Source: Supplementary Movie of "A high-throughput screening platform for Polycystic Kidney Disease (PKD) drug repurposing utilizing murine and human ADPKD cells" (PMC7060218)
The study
The authors screen drug collections on cultured kidney epithelial cells with and without the polycystic kidney disease gene Pkd1, in flat monolayers and in a 3D gel, to look for compounds that could be repurposed for this disease, in which fluid-filled cysts form in the kidney.

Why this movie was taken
It is part of setting up the 3D culture assay. The cells are PN24, a Pkd1-null mouse postnatal kidney line of proximal tubule origin, embedded in 40% Matrigel. The file carries no cell label; the line is taken from where the text cites the movie. No drug treatment is mentioned for it. It was recorded on an IncuCyte S3 live-cell system; the grey images look like transmitted light, with no fluorescent marker. Single panel, field 1.49 x 1.17 mm, scale bar 300 µm. The printed clock runs from day 0, 0:00 to day 8, 16:00, over about 27 distinct frames (roughly 8 h apart if evenly spaced).

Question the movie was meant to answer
How do these cells behave over days in a 3D gel, and do they all behave alike?

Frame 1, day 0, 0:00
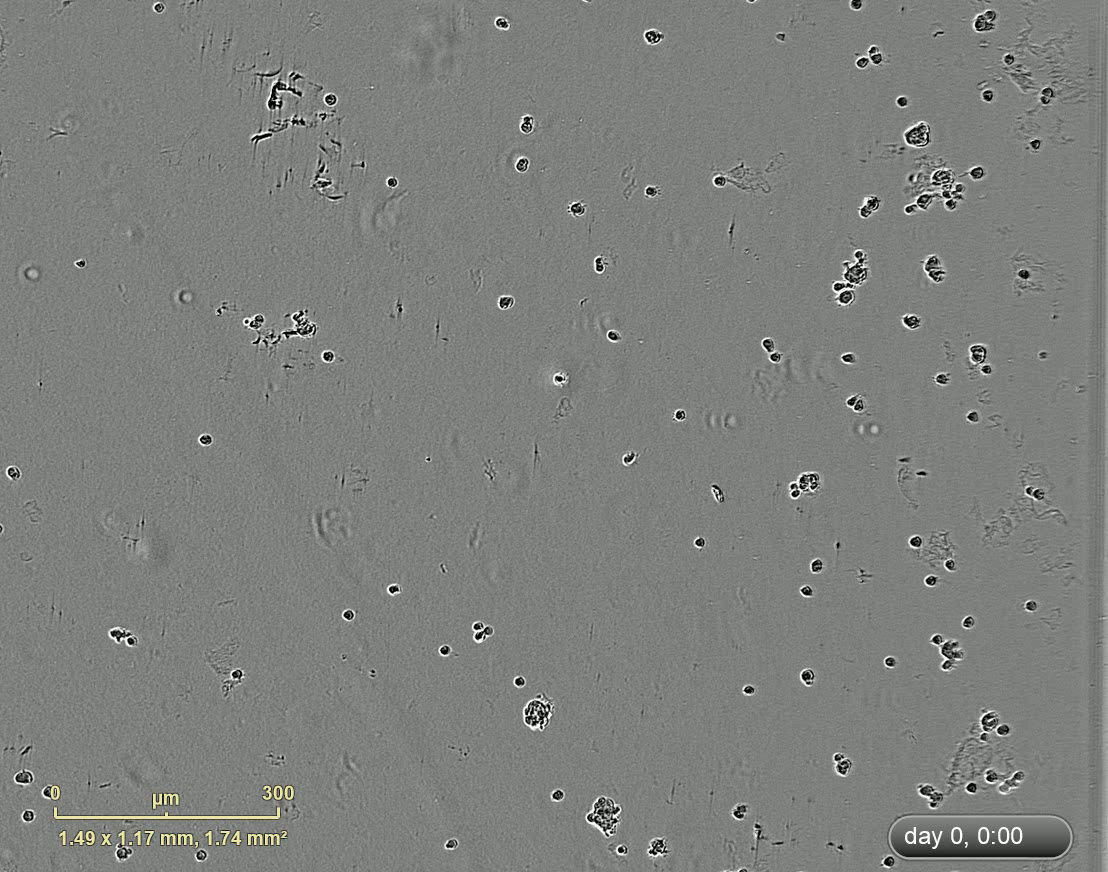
These are PN24 cells, kidney epithelial cells of proximal tubule origin that lack Pkd1, suspended in a Matrigel-based matrix rich in laminin and collagen IV. In a tubule, such cells sit on basement membrane, join their neighbours through junctions and face a fluid-filled lumen with their apical surface. Polycystin-1, the Pkd1 product, helps keep tubule diameter in check; when it is lost in the kidney, the epithelium proliferates, secretes fluid and widens into cysts. In other 3D epithelial cultures, integrin contact with matrix orients polarity, and a dividing cell can build a hollow sphere. The movie asks what these mutant cells build without a drug, and whether every founder does the same.

At the start, the cells have not yet organised. Most are single, rounded and roughly 15 µm across, with no long protrusions, so they have probably not yet gained traction on the gel. Others sit in pairs or compact clumps up to about 50 µm, most likely carried over from incomplete dissociation, since there has been no time to grow them here. None shows a clear lumen. A few have ragged outlines, which could mean blebbing, damage or attached debris. Founders therefore already differ in cell number, neighbour contact and perhaps health; blurred rings suggest that some lie at other depths.

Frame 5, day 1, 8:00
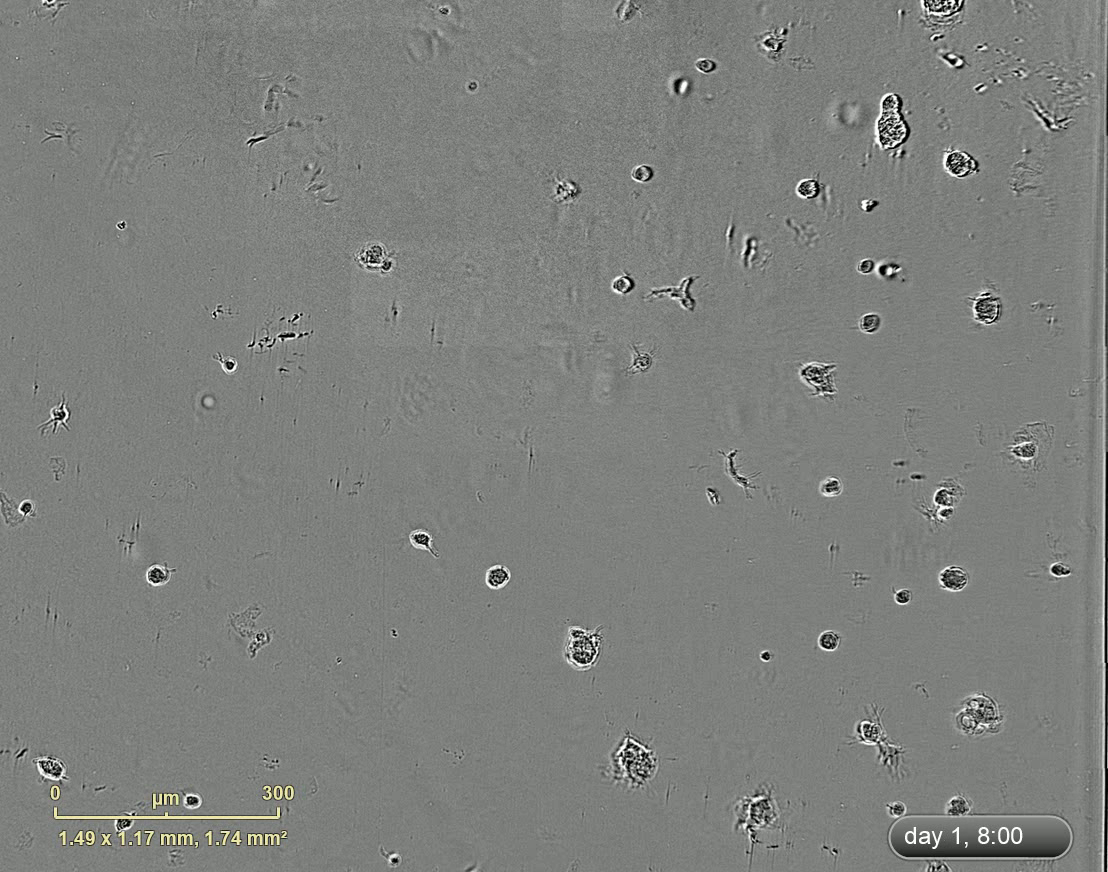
The founders have engaged the gel and begun to diverge. Many smooth, rounded ones are now 25-30 µm across. Starting from one 15 µm cell, that is a five- to eightfold gain in volume, more than two divisions would give, so cells probably also enlarged, joined, or began as doublets and clumps. Others became protrusive: short spikes appeared by 8 h, slender branched cells or pairs by 16 h, and at 24 h the longest forked one spanned about 120 µm. That one had shortened by 32 h. A smaller founder seems to switch back and forth: probably the same cell is spindly at 16 h, smooth and round at 24 h, and star-shaped at 32 h. Actin-driven extension and integrin traction could explain such short-lived arms, whereas the compact structures probably favour cell-cell adhesion.

Clumps look fuller, and one joined a smaller round neighbour: separate at 16 h, narrowly touching at 24 h, broadly joined at 32 h. Cadherin junctions are a plausible glue. Neither form shows a convincing lumen.

Most structures drifted together relative to fixed marks, fastest early, as a settling gel would carry them; this is not migration, and the lower count does not by itself mean death.

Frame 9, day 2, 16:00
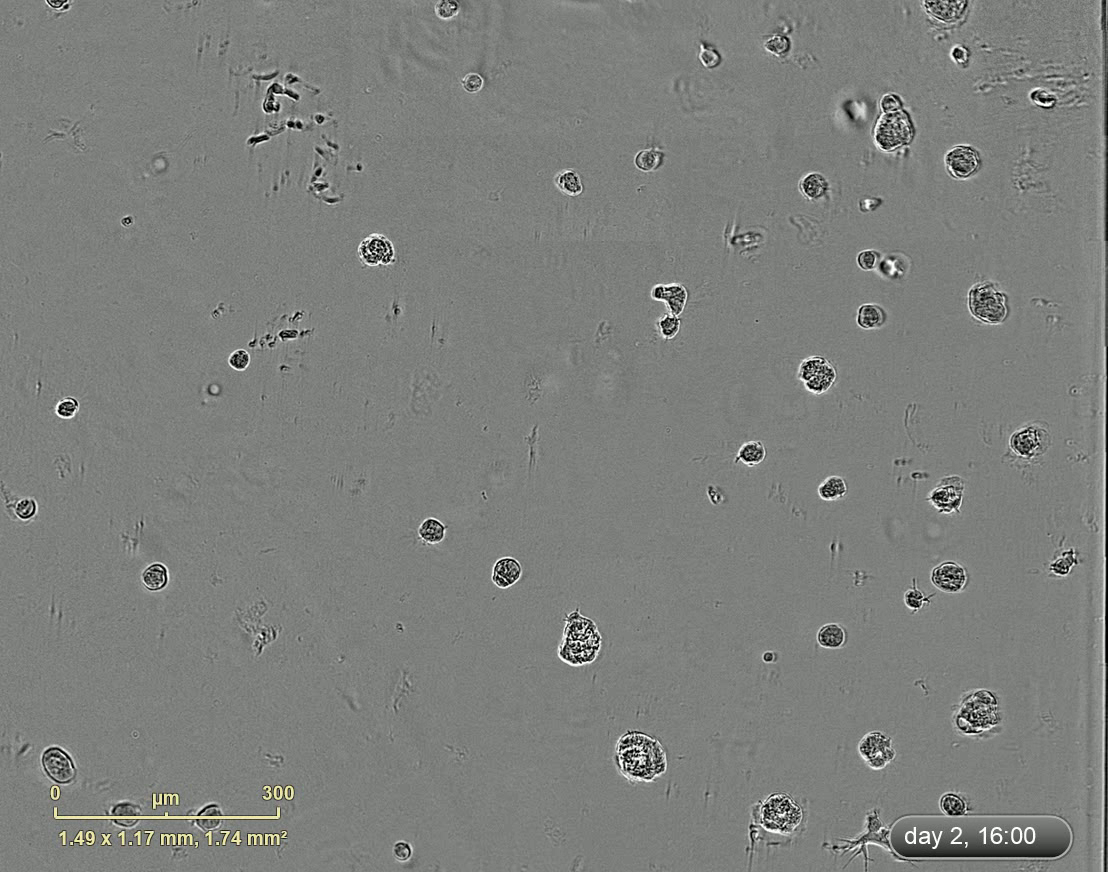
Most of the protrusive founders withdraw their arms and become compact, so the spiky form was largely a phase rather than the separate fate my last note implied. The longest thin cell has pulled into a compact body with only short spikes by day 1, 16:00, and is a nearly smooth sphere by day 2, 16:00; the star-shaped one is round by day 1, 16:00, and the large spiky clumps smooth over 8 to 16 h. Stronger cadherin adhesion and cortical actomyosin tension probably pull the cells inward.

Traction also brings founders together: a forked cell shortens while its round and spiky neighbours close in. The round one touches it by day 1, 16:00, and the spiky one, moving nearly 60 µm in all, joins them by day 2, 16:00, still as a distinct body. Nearby structures shift only about 10 µm, so this is more than gel drift. The clump that joined a smaller neighbour still shows a notch between them.

Many spheroids are larger, consistent with proliferation, while a few tiny ones have not grown. A minority stays invasive, and one previously smooth founder now bears spikes. No lumen is convincing; bright rims can be refraction.

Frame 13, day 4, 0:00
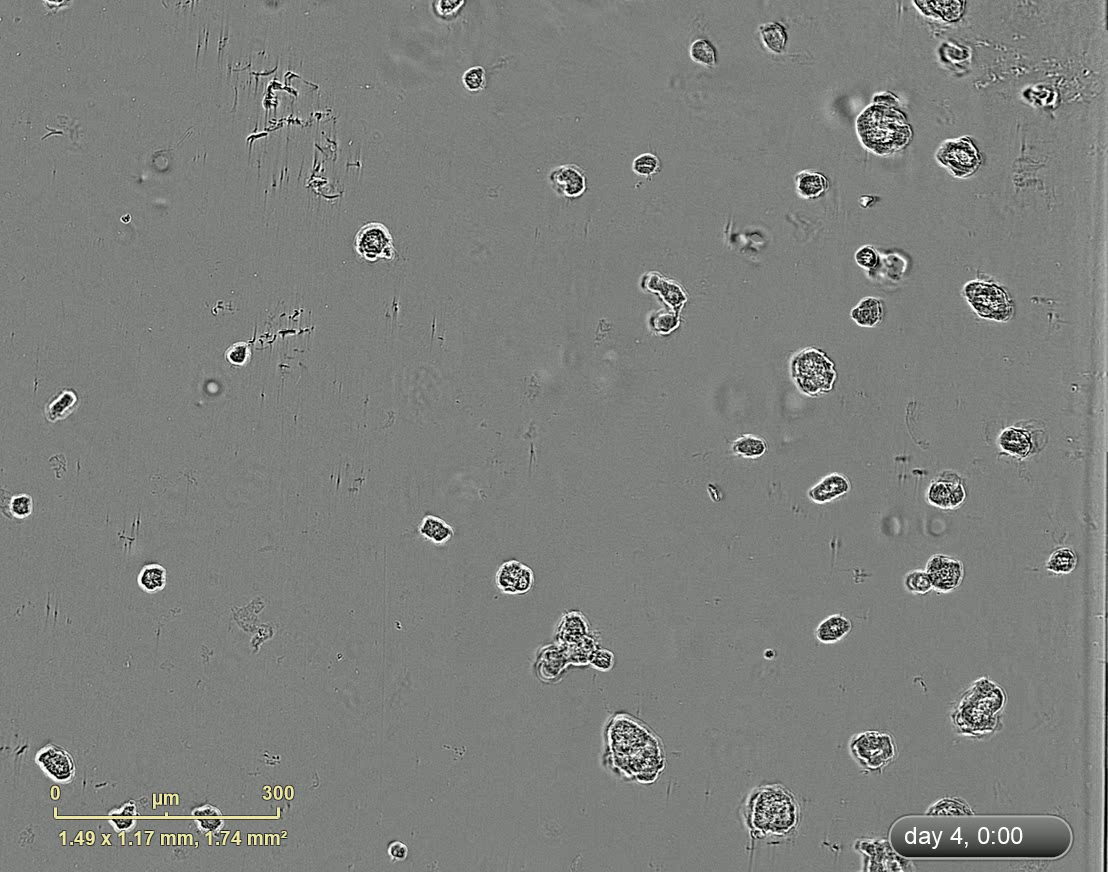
The cells now grow more than they reach out, and the structures they build differ more. Large spheroids enlarge in different ways: one lengthens from about 70 to 100 µm while widening little, and the clump that took in a neighbour widens from about 55 to 75 µm, its smaller partner still a distinct cap. Mostly granular interiors suggest mainly cell division, though swelling may contribute. One former sprawling group, now compact, shows a short pale slit from day 3, 8:00 that could be an early lumen. Several small or tiny founders hardly grow.

Shape diverges too. Some small spheroids lengthen steadily, one from about 38 to 55 µm, perhaps through oriented division or anisotropic matrix resistance. One large clump begins bulging by day 3, 8:00 and becomes several joined round lobes, so growth or rearrangement is locally uneven.

The minority I called invasive has largely compacted as well: the remaining sprawling group, partly hidden, trades its long thin arms for a broad block over day 3, and a small spiky founder rounds up against its neighbour. They remain distinct, suggesting adhesion without full merging.

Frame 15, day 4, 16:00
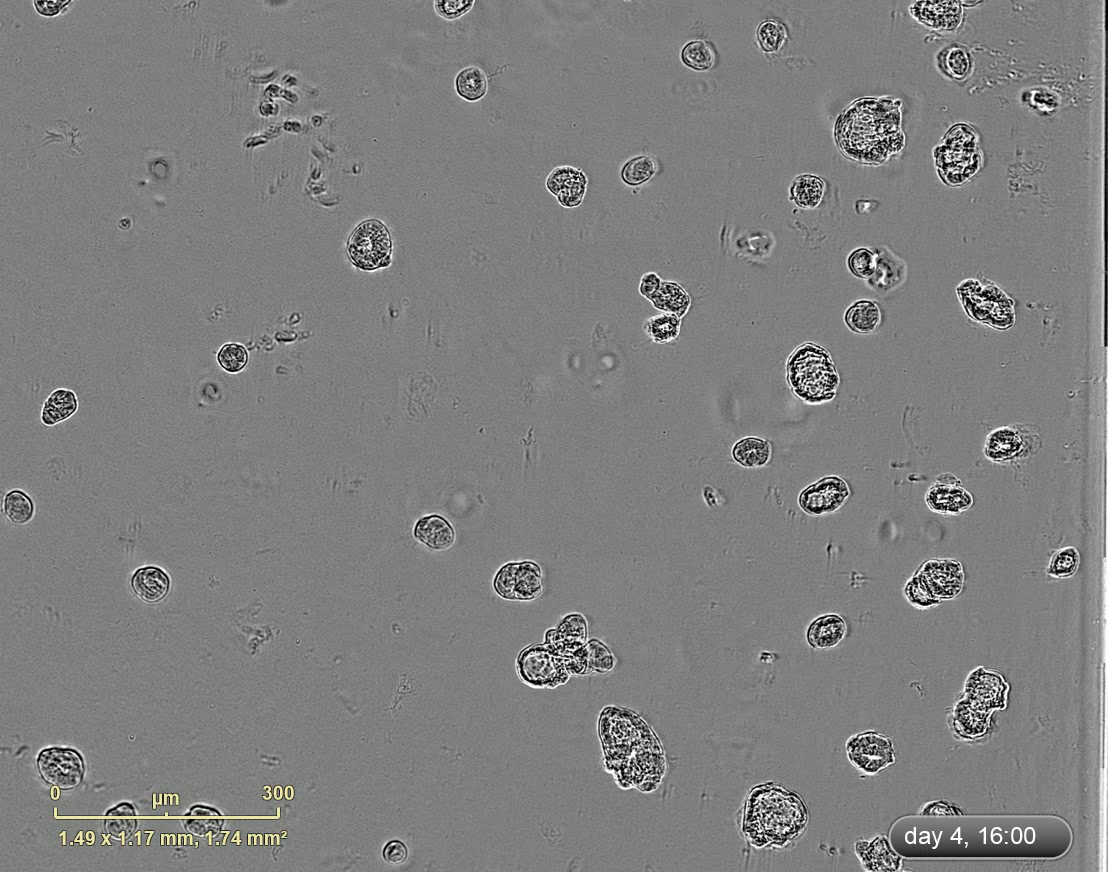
Growth now spreads to many small spheroids I had described as hardly growing, so at least some were slow rather than arrested. Most of their widening comes after 8:00, several going from about 30 to 40-45 µm, but nearby gel marks lose sharpness then too, so a focal shift probably exaggerates the jump. The elongated ones mainly thicken, becoming fuller ovals, so steady lengthening has not continued. The tiniest still do not grow.

Large structures reshape in opposite ways. The clump that took in a neighbour reaches about 90 µm and its cap no longer stands out, while another pair flattens against each other but keeps a seam; adhesion and tissue tension could drive this coalescence. Elsewhere, one compact clump stretches by 8:00 and then shows two lobes with a waist, probably through uneven growth or resistance from the gel.

A pale centre or slit inside a darker rim is now common: several small spheroids have one, some already by 8:00, and the slit in the compacted former sprawler persists. These are candidate lumens, although refraction could mimic them and fluid secretion remains unproven.

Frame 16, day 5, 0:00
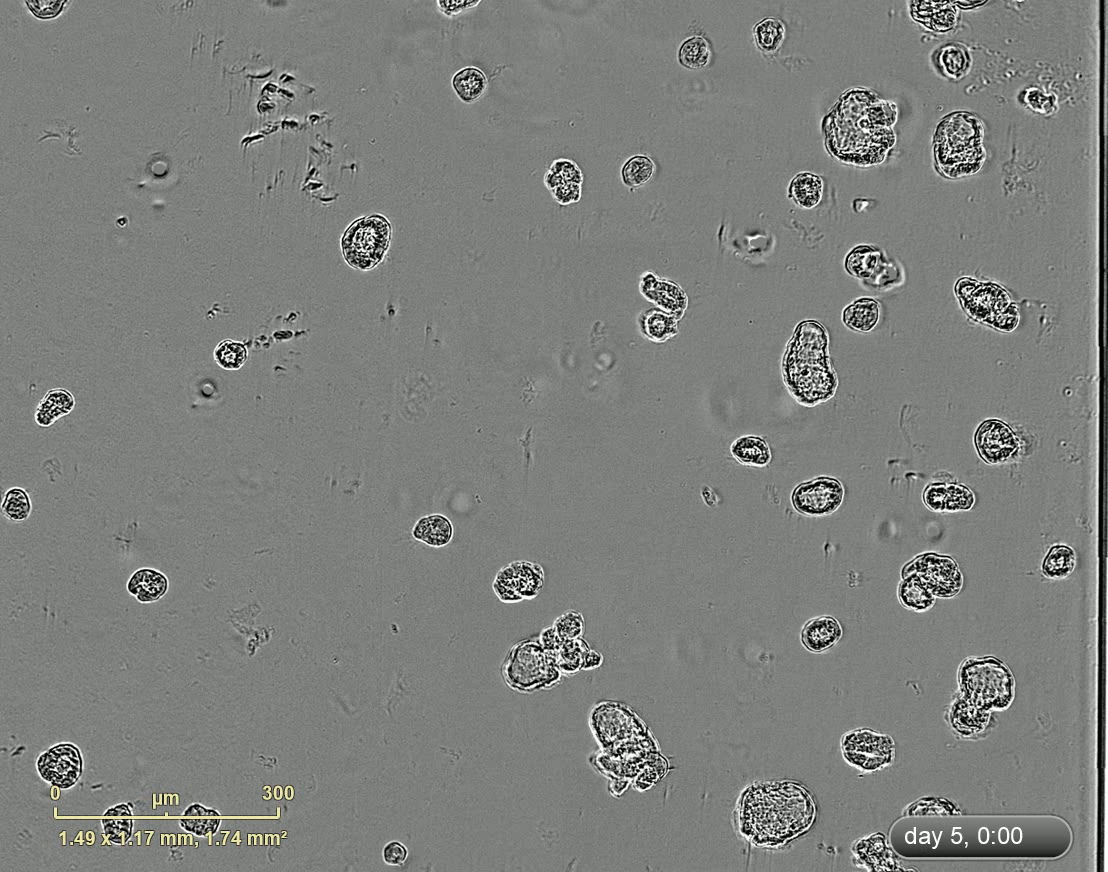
The larger structures now grow unevenly, pushing out lobes rather than expanding as spheres. One nearly oval spheroid gains a broad, smooth lobe and lengthens from about 80 to 110 µm in 8 h, with no visible neighbour to have fused with it. In the two-lobed clump, one lobe swells and becomes paler inside while the other stays granular. Another large clump breaks into knobs at one end. Local proliferation, cell rearrangement into softer gel, or fluid swelling could each do this; rotation might also reveal a hidden lobe.

Growth need not mean budding: one of the largest spheroids widens from about 88 to 105 µm along one axis and hardly along the other, becoming a smooth, slightly oval body without lobes.

Coalescence is not one-way, since the flattened pair I described now shows a rounder smaller lobe and a clear notch. Most small spheroids widen little, as expected if refocusing exaggerated the earlier jump. One pale slit persists as focus changes, modestly strengthening it as a candidate lumen.

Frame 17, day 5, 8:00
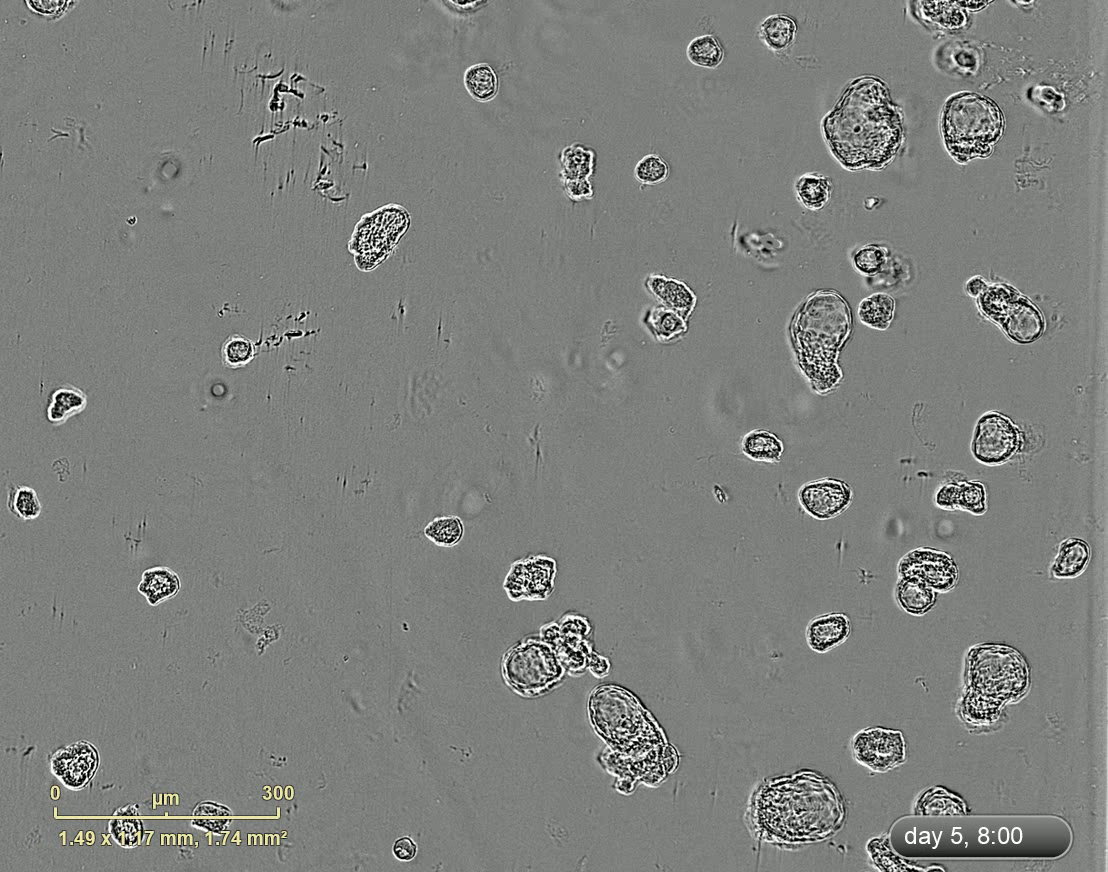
The larger epithelial structures now look partly cystic: smooth, pale lobes swell while the tissue attached to them stays granular. In the spheroid that pushed out a broad lobe, this lobe widens from about 48 to 80 µm in 8 h, and cell outlines show across its thin wall. The lobe alone would have gained more than fourfold in volume, but the whole body gained only about 1.5-fold, which fast division could nearly match. Much of the lobe's growth is therefore probably tissue moving in from the narrowing granular end, or rotation. The pale interior and thin wall still make fluid gathering in a sealed lumen likely, as in other work where PN24 cells grew fluid-filled cysts in Matrigel with cAMP-raising drugs (PMC9730828); fluid is not measured here.

The pattern recurs: a granular clump now carries a pale lobe about 50 µm wide and a separate small bud, and several knobby clusters have a smooth, rimmed lobe at one end.

Others do not follow. One smooth oval becomes granular and lengthens to about 95 µm, while many small spheroids hardly grow and some turn angular, perhaps from renewed traction.

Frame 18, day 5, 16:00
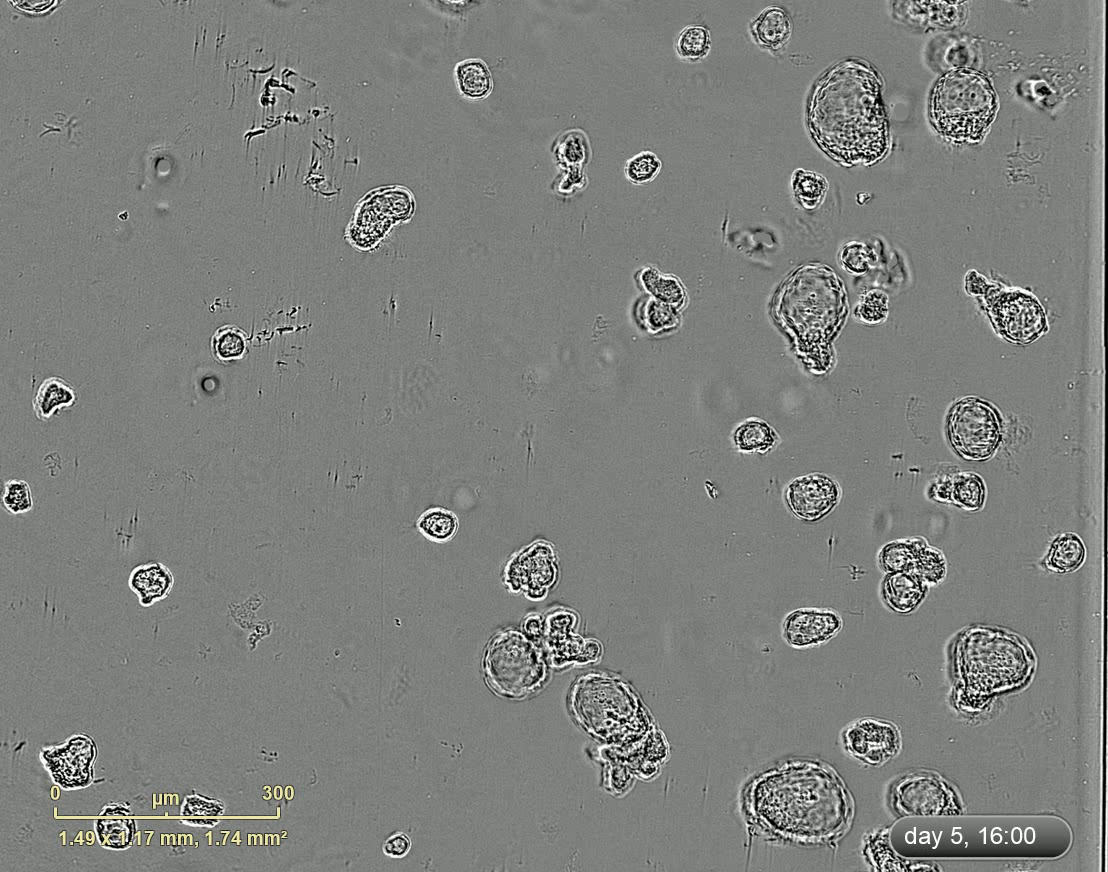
The partly cystic spheroids keep swelling, at the apparent expense of their granular ends. The smooth lobe followed before widens from about 80 to 100 µm, roughly doubling its volume if near-spherical, while its granular tail shrinks to a short neck. A second two-lobed clump does the same, from about 82 to 108 µm. Fluid secretion probably stretches the wall while granular-end cells join it, though rotation could hide some tissue. Simpler spheroids expand too: one grows from about 62 × 70 to 75 × 87 µm and now shows a double contour, suggesting an epithelial wall around a lumen.

The granular oval I listed as not following now has a smooth, pale lobe, so it may have been delayed. The clump with a pale lobe rounds up, leaving its bud on a granular stalk, whereas another oval develops a cleft and becomes part of a three-lobed cluster.

Many small spheroids barely grow; a few have pointed corners, so differences between founders persist.

